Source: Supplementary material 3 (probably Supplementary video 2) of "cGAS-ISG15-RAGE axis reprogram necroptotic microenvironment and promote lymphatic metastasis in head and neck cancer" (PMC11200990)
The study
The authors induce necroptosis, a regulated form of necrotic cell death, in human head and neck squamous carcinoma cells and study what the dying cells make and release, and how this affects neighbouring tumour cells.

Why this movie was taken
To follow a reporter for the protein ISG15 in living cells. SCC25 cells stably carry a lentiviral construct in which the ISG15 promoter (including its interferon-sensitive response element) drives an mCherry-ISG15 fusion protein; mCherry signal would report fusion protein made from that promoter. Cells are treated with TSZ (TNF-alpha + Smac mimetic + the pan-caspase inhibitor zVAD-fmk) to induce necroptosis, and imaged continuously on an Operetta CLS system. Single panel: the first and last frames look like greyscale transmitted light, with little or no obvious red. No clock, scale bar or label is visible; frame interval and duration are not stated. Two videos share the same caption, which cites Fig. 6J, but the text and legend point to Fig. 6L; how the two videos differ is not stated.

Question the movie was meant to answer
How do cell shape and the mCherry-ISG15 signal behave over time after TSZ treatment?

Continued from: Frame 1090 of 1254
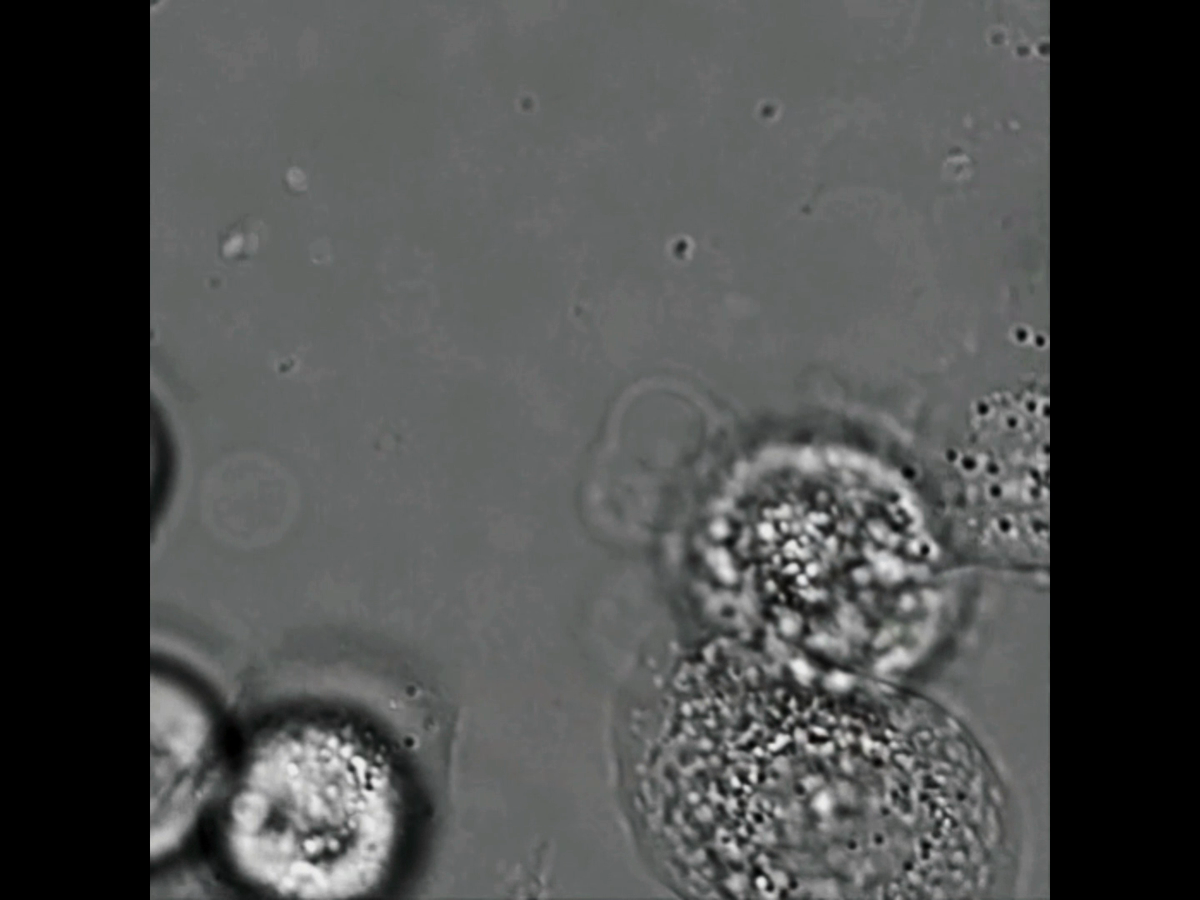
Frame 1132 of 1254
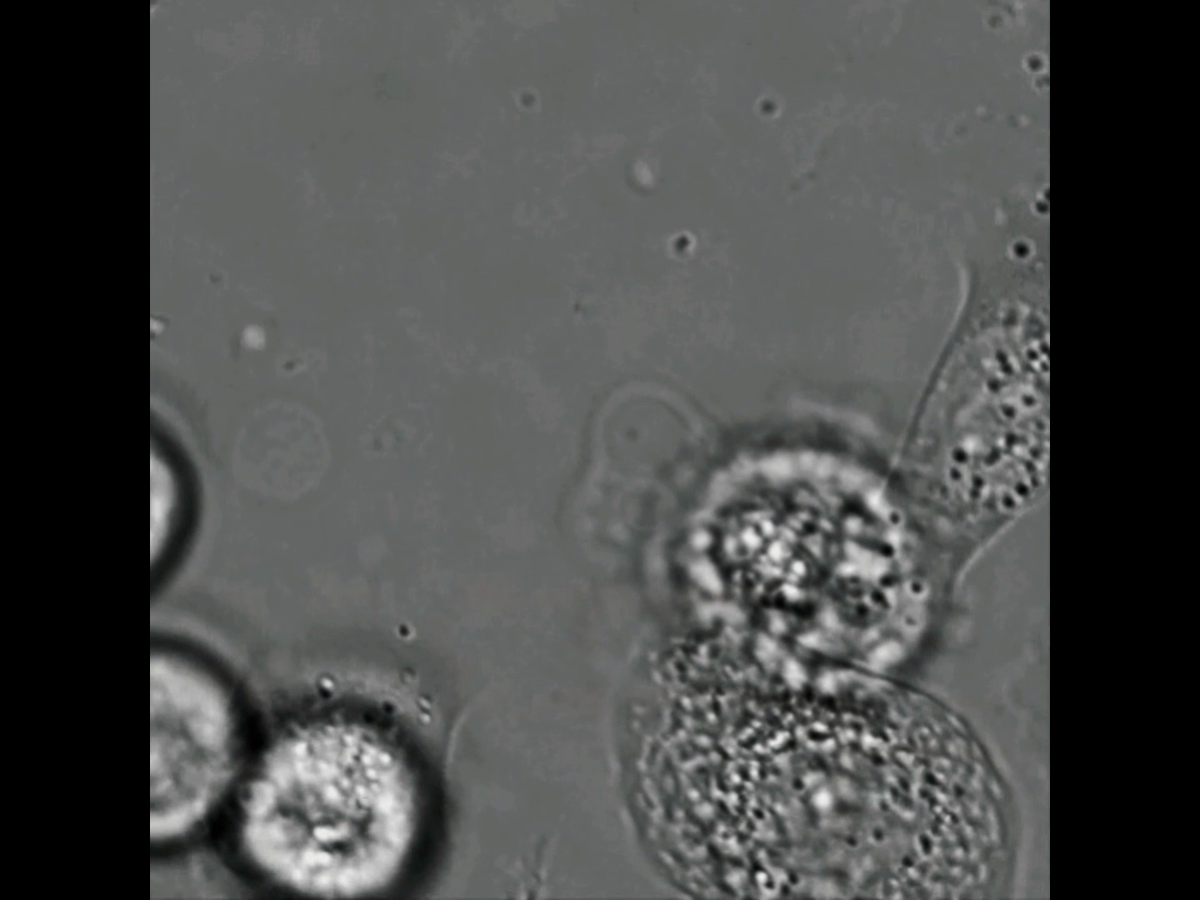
The surviving SCC25 cells stay mechanically active around the lysed shell, and none visibly gains mCherry-ISG15. The granule-bearing neighbour moves farther into view and draws its body into a tapered form. Smooth, inward-curving edges appear on both flanks, as expected when actomyosin tension pulls a free membrane taut between adhesions. One anchor appears to lie at the shell, where dark granules move from its margin well over its side. The neighbour's thin cytoplasm is probably sliding over or under the shell; mixing or uptake of remnants is not shown.

The shell stays permeable and packed, though its central vesicles look coarser and its attached bubble becomes more irregular, consistent with passive decay of dead membrane.

The negative rounded cell remains refractile while granules shuttle in and out beyond its body, and it shifts toward a persistent curved edge. This strengthens the attached-lamella reading, with organelles probably transported along microtubules, but the body has not flattened. The flat neighbour keeps its nuclear region and smooth outline, but neither its central granules nor its peripheral particles rearrange, so it resembles the inert shell more than the living cells.

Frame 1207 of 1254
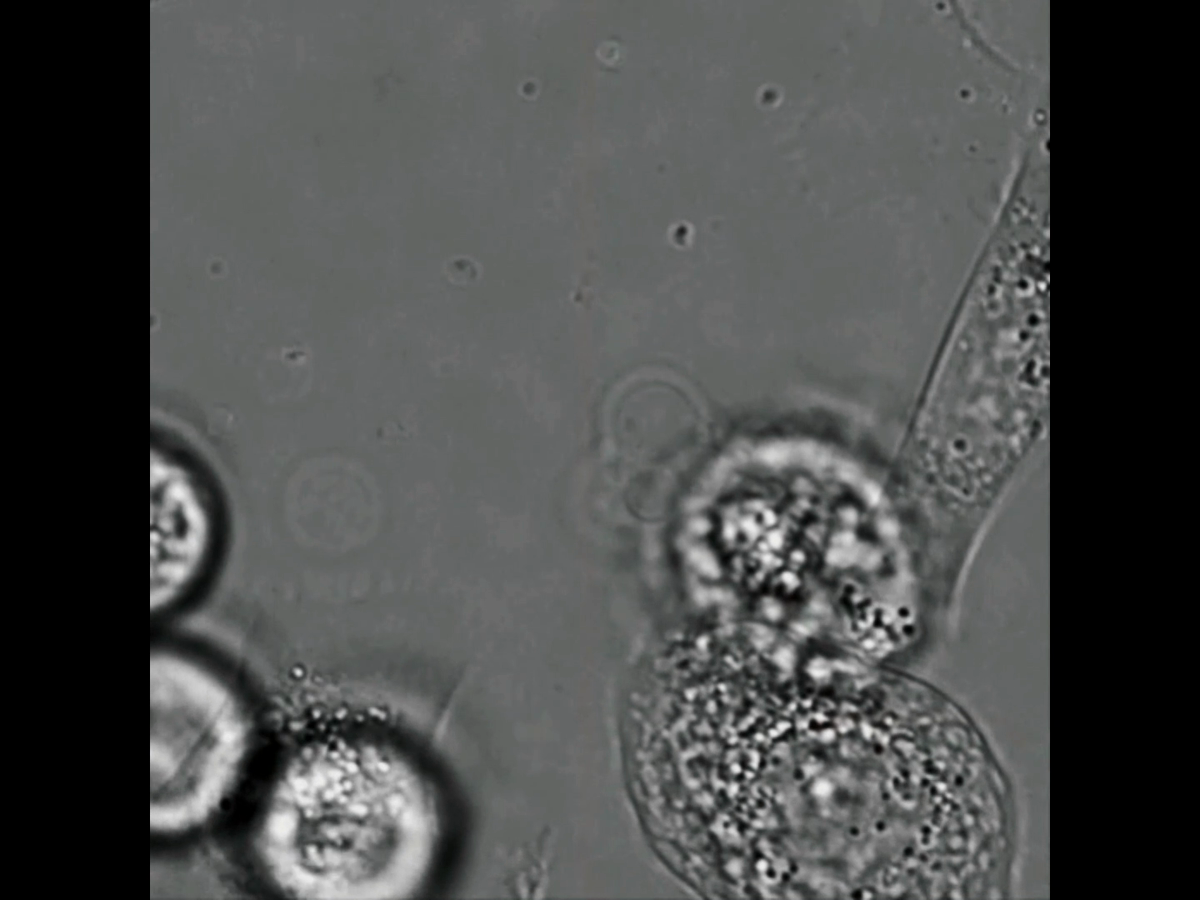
The granule-bearing SCC25 neighbour is stretching away from the lysed shell while still anchored there, so it remains a living, force-generating cell. Its body slides off in the direction away from the shell and elongates, its inward-curved edges staying taut. Dark granules along the bridge to the shell thin out. Most now lie in the receding body, while a separate group compacts over the shell's side next to the flat neighbour. That group probably sits in the cell's adhesive end, carried there by microtubule transport or local contraction; granules taken from or belonging to the shell cannot be excluded, and uptake remains unproven.

The negative rounded cell sends more granules beyond its thick body, now crowded toward its partner, within the same faint edge. This supports a thin, attached lamella, yet the body stays refractile and does not flatten.

The shell shows no further collapse, and its attached bubble keeps its lobes. The flat neighbour stays inert. No moving cell visibly lyses or gains mCherry-ISG15, so the strong reporter response remains limited to one cell; cell death probably does not.

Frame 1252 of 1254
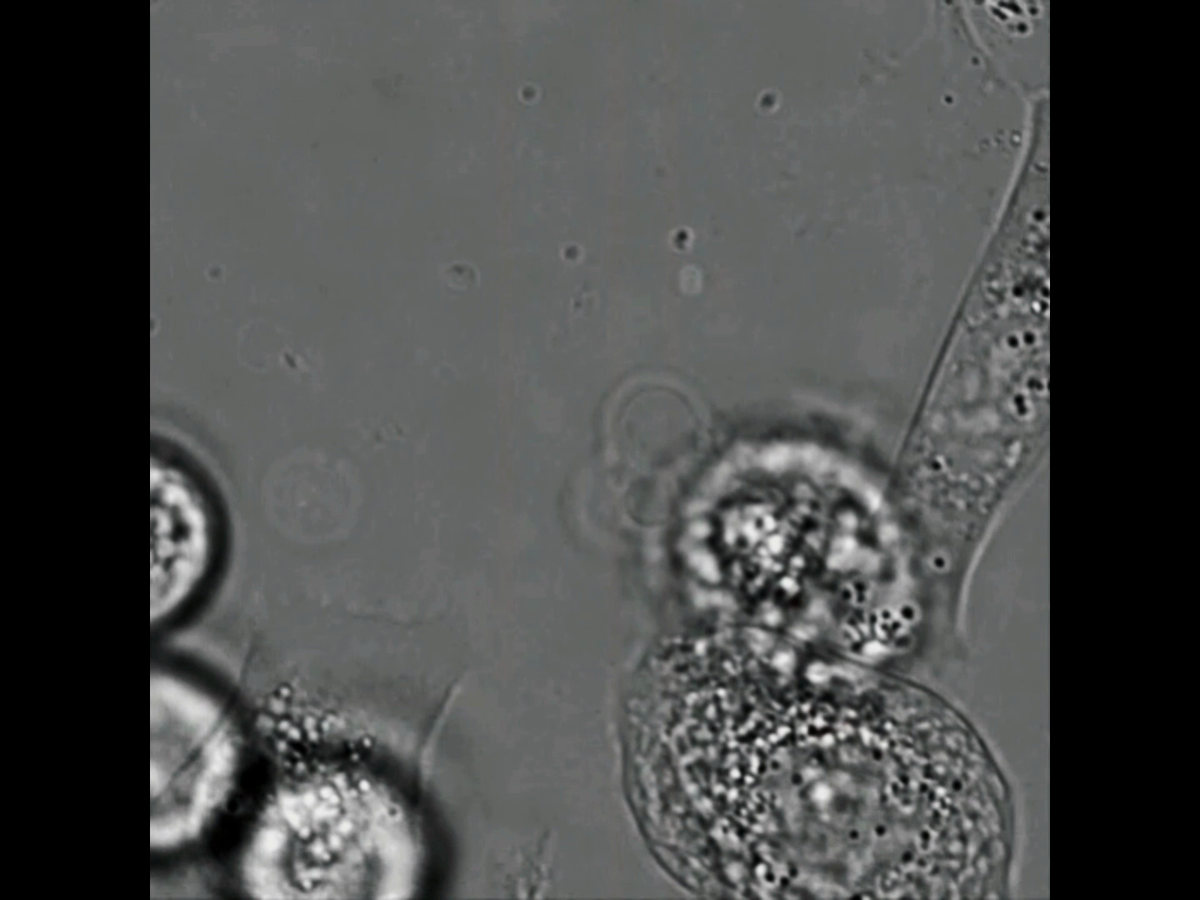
The negative rounded SCC25 cell is pulling its thick body away from a thin sheet that stays attached, so it remains mechanically active. The body holds nearly still, then shifts away late in the interval, while more granules lie beyond its margin. The ribbed line farther out becomes a more continuous edge, and a side edge lengthens into an inward curve. Together these now outline a lamella anchored at its front and under tension, though the refractile body has not flattened.

The granule-bearing neighbour still bridges to the lysed shell. One dark granule leaves the group over the shell's side, lingers in the bridge and ends nearer the neighbour's body. This favours the group belonging to the neighbour and moving by transport, over debris from the shell. Another granular cell edges in beside it.

The shell barely changes, and the flat neighbour keeps its static granules and smooth outline, so both look dead. No moving cell lyses or gains mCherry-ISG15. The reporter sequence, gradual accumulation followed by abrupt loss, is therefore seen in one cell, whereas death probably also reached a neighbour with no diffuse signal. Other survivors rounded without either outcome, so rounding alone predicted neither.

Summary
In TSZ, TNF-alpha, loss of cIAPs and caspase block are known to favour RIPK1-RIPK3-MLKL signalling and membrane lysis (TSZ raises phospho-MLKL in SCC25 cells, PMC7244585), while interferon or IRF signalling can activate the ISG15 promoter. Neither pathway is imaged directly here. The frame interval is unknown, so times are frame numbers. One SCC25 cell began flat with at most trace mCherry-ISG15 (frame 1), drew in its cytoplasm and rounded up (160-394) as signal began to rise. The signal paused while the cell elongated (about 400-490), then climbed several-fold as it crawled and lost its lamella (about 500-680), probably through new synthesis. By 790 it was spherical; total signal fell by about a fifth from its peak near 680-710 to 1045 while a neighbour pulled on it and detached. Its membrane then failed abruptly: about nine-tenths of the signal vanished by 1048 and nearly all by 1051, its refractile rim faded, and clear bubbles appeared. A vesicle-packed shell persisted to the end. A flat neighbour without diffuse signal lost organelle movement gradually (about 500-720), gained a smooth swollen outline (from about 800) and stayed inert, so it probably died earlier. Other cells rounded, stretched or moved granules into thin lamellae and survived.

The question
The movie answers partly. In one cell, mCherry-ISG15 rose in two steps, during rounding (319-394) and crawling (about 500-680), declined slowly in the sphere (790-1045), and was lost within a few frames as the membrane failed (1045-1051). Frames 1, 535, 913 and 1057 show the sequence; the near-absent signal in the first and last frames hides it. The fall reports loss of soluble protein, not promoter shut-off. Rounding thickens the cell, so the first step is not a clean measure of synthesis; the second, during spreading, supports it better. The brightest areas approach the display limit. The companion movie shows the same rise, plateau and sudden loss (near its frame 1027) in another cell. With one strong responder in each, no untreated control, no MLKL or RIPK inhibition and no time scale, neither TSZ dependence nor population behaviour is established.

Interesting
First, a strong reporter rise preceded abrupt lysis, but death probably did not require it: the flat neighbour became inert and swollen without diffuse signal, and pale, still, reporter-poor cells also appear in the companion movie. ISG15 induction may depend on how long a dying cell keeps synthesising protein, or differences in construct expression may explain it. Confidence is moderate for the neighbour's arrest, low for its cause. Test: track many clonal reporter cells with a membrane-impermeant dye and a constitutive fluorescent protein, with or without MLKL.

Second, rounding was not terminal: the positive cell crawled again, and a negative cell probably put out a lamella. Cells may stay mechanically competent, perhaps repairing membrane, until late. Confidence is moderate for motility, low for repair. Test: image actin, phospho-MLKL and ESCRT-III, and inhibit myosin.

Third, the flat neighbour's compact juxtanuclear signal was brightest on arrival (about 394), fell by about half by 607, then was mixed with the bright cell's glow and vanished almost in step with its lysis (1045-1057). It could be lysosomal mCherry lost as that cell died; autofluorescence and bleaching are equally possible, and lysis products need not be involved. Confidence is low. Test: LAMP1 co-labelling, reporter-free controls and a viability dye.

